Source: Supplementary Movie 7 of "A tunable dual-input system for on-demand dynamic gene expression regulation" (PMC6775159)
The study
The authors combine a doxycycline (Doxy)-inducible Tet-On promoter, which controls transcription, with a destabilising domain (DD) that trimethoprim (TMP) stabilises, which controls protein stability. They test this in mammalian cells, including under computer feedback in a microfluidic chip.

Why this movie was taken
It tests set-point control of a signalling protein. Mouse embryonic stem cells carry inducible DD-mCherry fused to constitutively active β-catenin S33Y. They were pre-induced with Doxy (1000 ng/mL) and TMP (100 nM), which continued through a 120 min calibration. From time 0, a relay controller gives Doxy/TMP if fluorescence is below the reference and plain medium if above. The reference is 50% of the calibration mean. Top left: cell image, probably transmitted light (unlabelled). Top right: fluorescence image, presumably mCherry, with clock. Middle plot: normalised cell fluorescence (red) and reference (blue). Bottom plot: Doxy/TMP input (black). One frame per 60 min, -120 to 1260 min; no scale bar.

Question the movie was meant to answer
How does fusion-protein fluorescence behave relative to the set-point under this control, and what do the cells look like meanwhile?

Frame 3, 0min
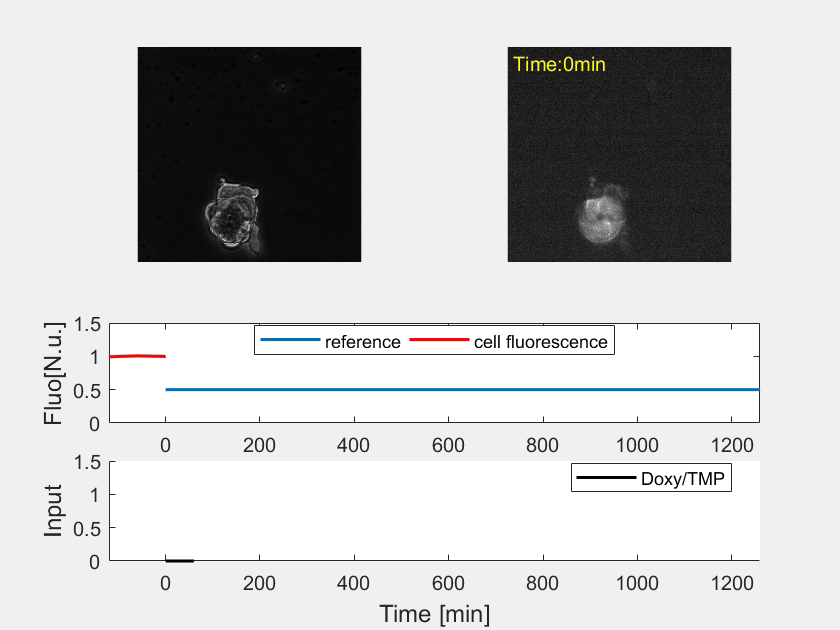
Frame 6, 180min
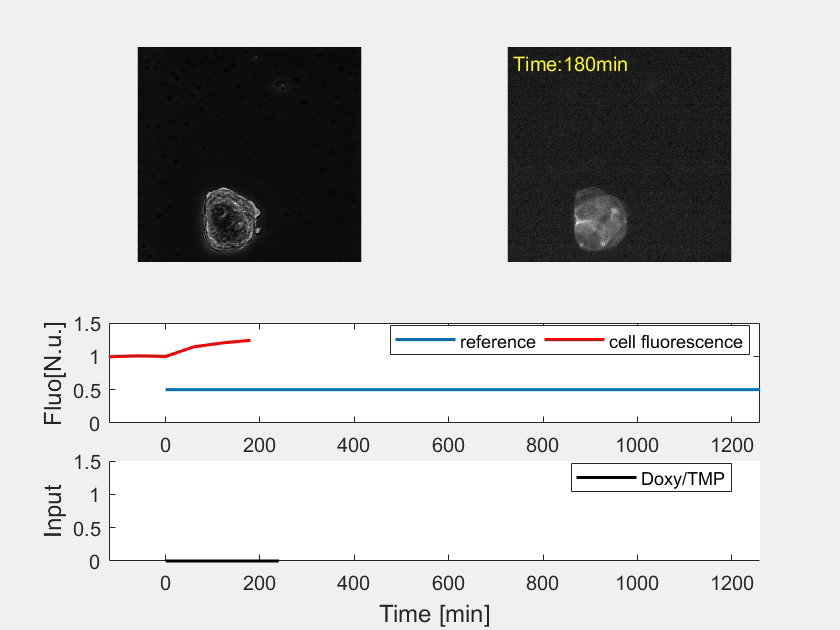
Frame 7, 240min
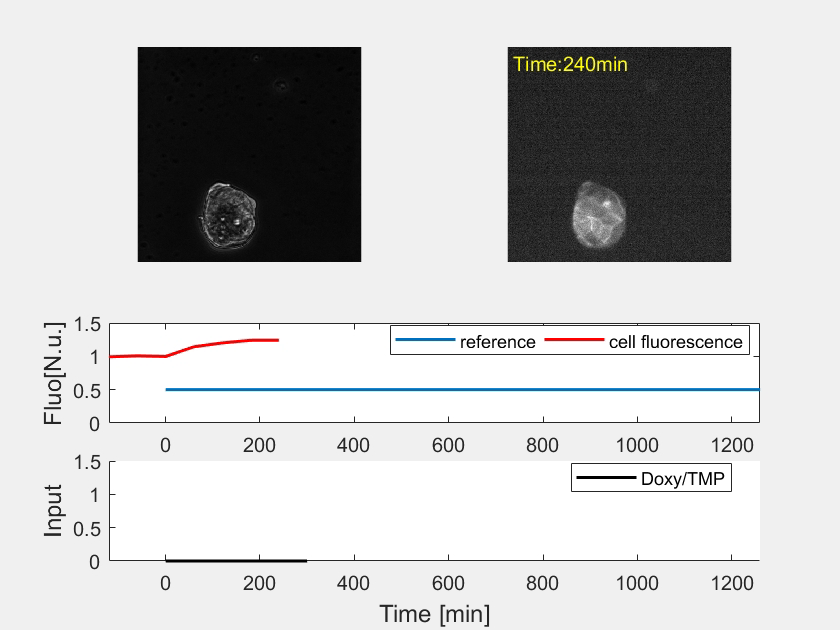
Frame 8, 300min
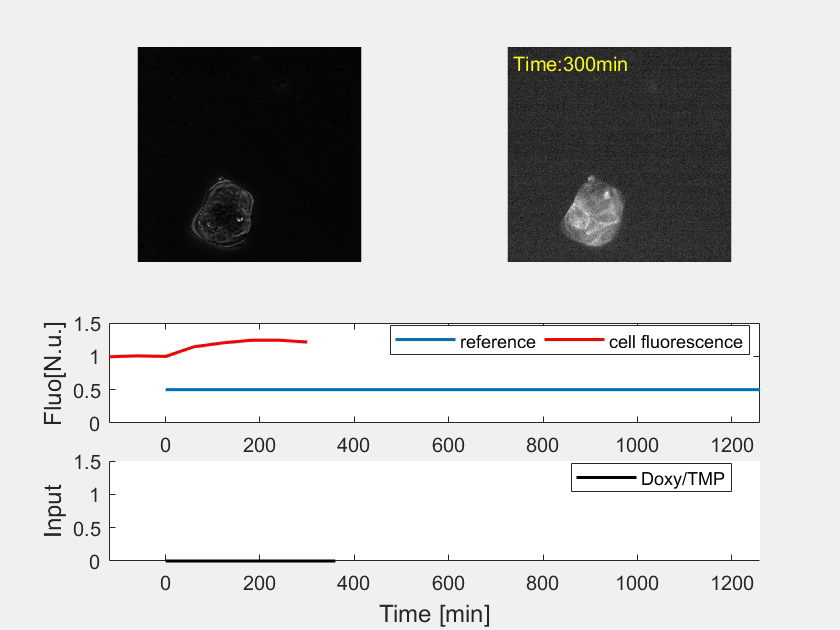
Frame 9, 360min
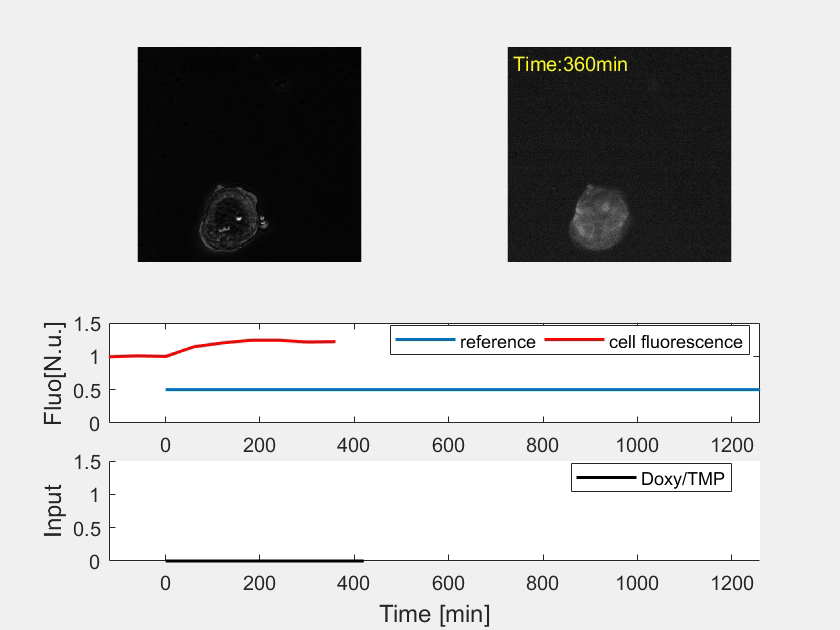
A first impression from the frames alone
Fusion signal never approaches the set-point during 21 h of commanded drug withdrawal. The frames show input at 0 throughout. Normalised mCherry rises to about 1.3, falls to about 0.88 and ends near 0.98, never reaching 0.5. Established knowledge: stopping Tet-On transcription and removing the DD stabiliser should both lower the pool. Inference: drug reached the cells despite the command, synthesis leaked, or this colony clears the fusion very slowly. Because the relay only compares signal with reference, it has no way of detecting a failed actuator.

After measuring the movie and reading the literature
Β-catenin reporter never switched off after drug withdrawal
After a computer ordered the two inducing drugs removed, one stem-cell colony kept its red β-catenin reporter for 21 hours, a failed control run that the authors themselves plot and discuss.

What cannot be tested comes first: this is one colony in one run, and the dye record of what medium reached it, said in the Methods to have been measured, is not in any figure I opened. The cause is therefore inferred.

The movie follows a mouse embryonic stem cell colony carrying a red, drug-stabilised β-catenin. Once both drugs are ordered off, the red signal should halve. In 1 of 1 colony it does not: the plotted mean climbs to 1.29 at 7 h, drops to 0.89 at 11 h and ends at 0.97, with the command at zero. The pixels agree (r = 0.96). The first reader's observation is right.

The plot is an average over the colony area. Between 7 and 11 h that area grows by 39%, which accounts for the fall of the mean. The summed signal does not fall. Counted from time 0 it rises about 1.2-1.3-fold by 7 h and 1.3-1.45-fold by the end, by two calculations. Against leaning on this: the total was already rising before withdrawal, late signal is increasingly punctate, and the noise calibration failed in one of five movies (Movie 2).

Comparisons are single runs. The same fusion at tenfold lower drug crosses the set-point at about 9 h (Movie 8). DDmCherry without β-catenin, at the high doses, crosses at about 3 h (Movie 3), which counts against a general failure to wash out that dose. Neither protein nor dose alone accounts for all three.

The titration of this line shows more signal at 50-100 than at 1000 ng/mL Doxy, and little at 5. A colony being slowly washed out from 1000 could thus brighten before it dims. That is inference from 24 h steady states. Removing TMP leaves about 36% of this fusion's signal against 18% for DDmCherry, so the degron acts weakly here. I prefer incomplete drug removal (about 55%, including a plain delivery fault), with slow turnover contributing. Leak is unlikely.

The first reader listed these causes without choosing; that the relay cannot detect a failed actuator follows from its published rule.

None of this is a discovery. The paper states that levels 'never reached the desired set-point', plots the curve in Supplementary Fig. 4f, tabulates the error, suggests half-life and size, and obtains control with lower doses 'possibly easier to be washed-out'. Slow reversal after doxycycline withdrawal is known elsewhere. What is left is small: the sum did not fall in this colony, so slow half-life alone may not be enough.

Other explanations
A. Slower turnover of the fusion than of DDmCherry (the authors' first reason): sole cause about 20%, contributor about 60%. For: the degron acts weakly on it; without TMP about 36% of the 100 nM signal remains (52% in C1) against about 18% for DDmCherry (calculated). Beta-catenin half-life over 7 h per the authors' reply. DD-beta-catenin S33Y persists at 5-8 h of washout, gone at 24 h (Fig. 4j). Movie 3 against Movie 7 at equal dose favours it. Against: Movie 8 (1 of 1); rising total.

B. Long-lived mRNA plus almost no clearance: about 10%. Would give an early rise then a plateau, as seen. Against: Movie 8. Not modelled.

C. Pure failure of the medium switch in this run: about 25%, included in the 55%. The plotted input is only a command. Dye record not shown.

D. Leaky synthesis without Doxy: under 3%. TMP alone gives 0.4% positive cells.

E. Measurement artefact as the whole effect: under 10%. Pixels reproduce the plot. The mean is shaped by spreading; puncta, ragged edges, colony thickness and possible autofluorescence can inflate late sums.

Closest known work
PMC6775159 (source, opened), nearest: the identical run, reported as a failure, with half-life and size, then washout, as reasons. Left as new: only the split between mean and summed signal.

PMC6328932 (opened, passages): Dox-inducible TRPM7 in T-REx-293 cells returned to baseline only by 96 h after Dox removal. Same: slow switch-off. Differs: TetR, no degron, no feedback.

PMC4358958 (opened, passages): in mESCs, knockdown by a Dox-inducible shRNA reversed after 4-6 days of withdrawal. Differs: shRNA readout.

PMC8804270 (opened, passages): same DD-mCherry-beta-catenin S33Y system in beta-catenin-null mESCs; cells respond to drug removal in days-long assays. Differs: no chip control.

PMC13288455 (opened, passages): ecDHFR-DD review; levels reported to drop to very low on TMP removal, the expectation this run departs from.

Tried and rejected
Raw display intensity: rejected, frames are rescaled. Noise-scaled mean tested against the plotted trace in 5 movies: good in 3 of 5 (Movies 7, 8, 3: r 0.96-1.00, RMS 0.02-0.05), rough in Movie 1 (r 0.95, RMS 0.13), failed in Movie 2 (r 0.83, RMS 0.36, bias -0.33). I use no noise-scaled result from Movie 2. In Movie 2 the sum even changes direction with method (0.47 against 1.15 late).

My first wording, a 1.5-fold rise after withdrawal, used the calibration mean as baseline; from time 0 it is smaller and has been corrected. Trace readings under the legend (540, 840, 900 min in Movie 7; 540-600 in Movies 8 and 3) were tracking errors and were left out of a check. Focus loss or bleaching: both would tend to lower the signal. Edge clipping: mask touches the lower edge by at most 29 px, in late frames only. Leak: excluded by flow data. Kinetic model: not run. Two searches for the authors' related papers did not return those I wanted.

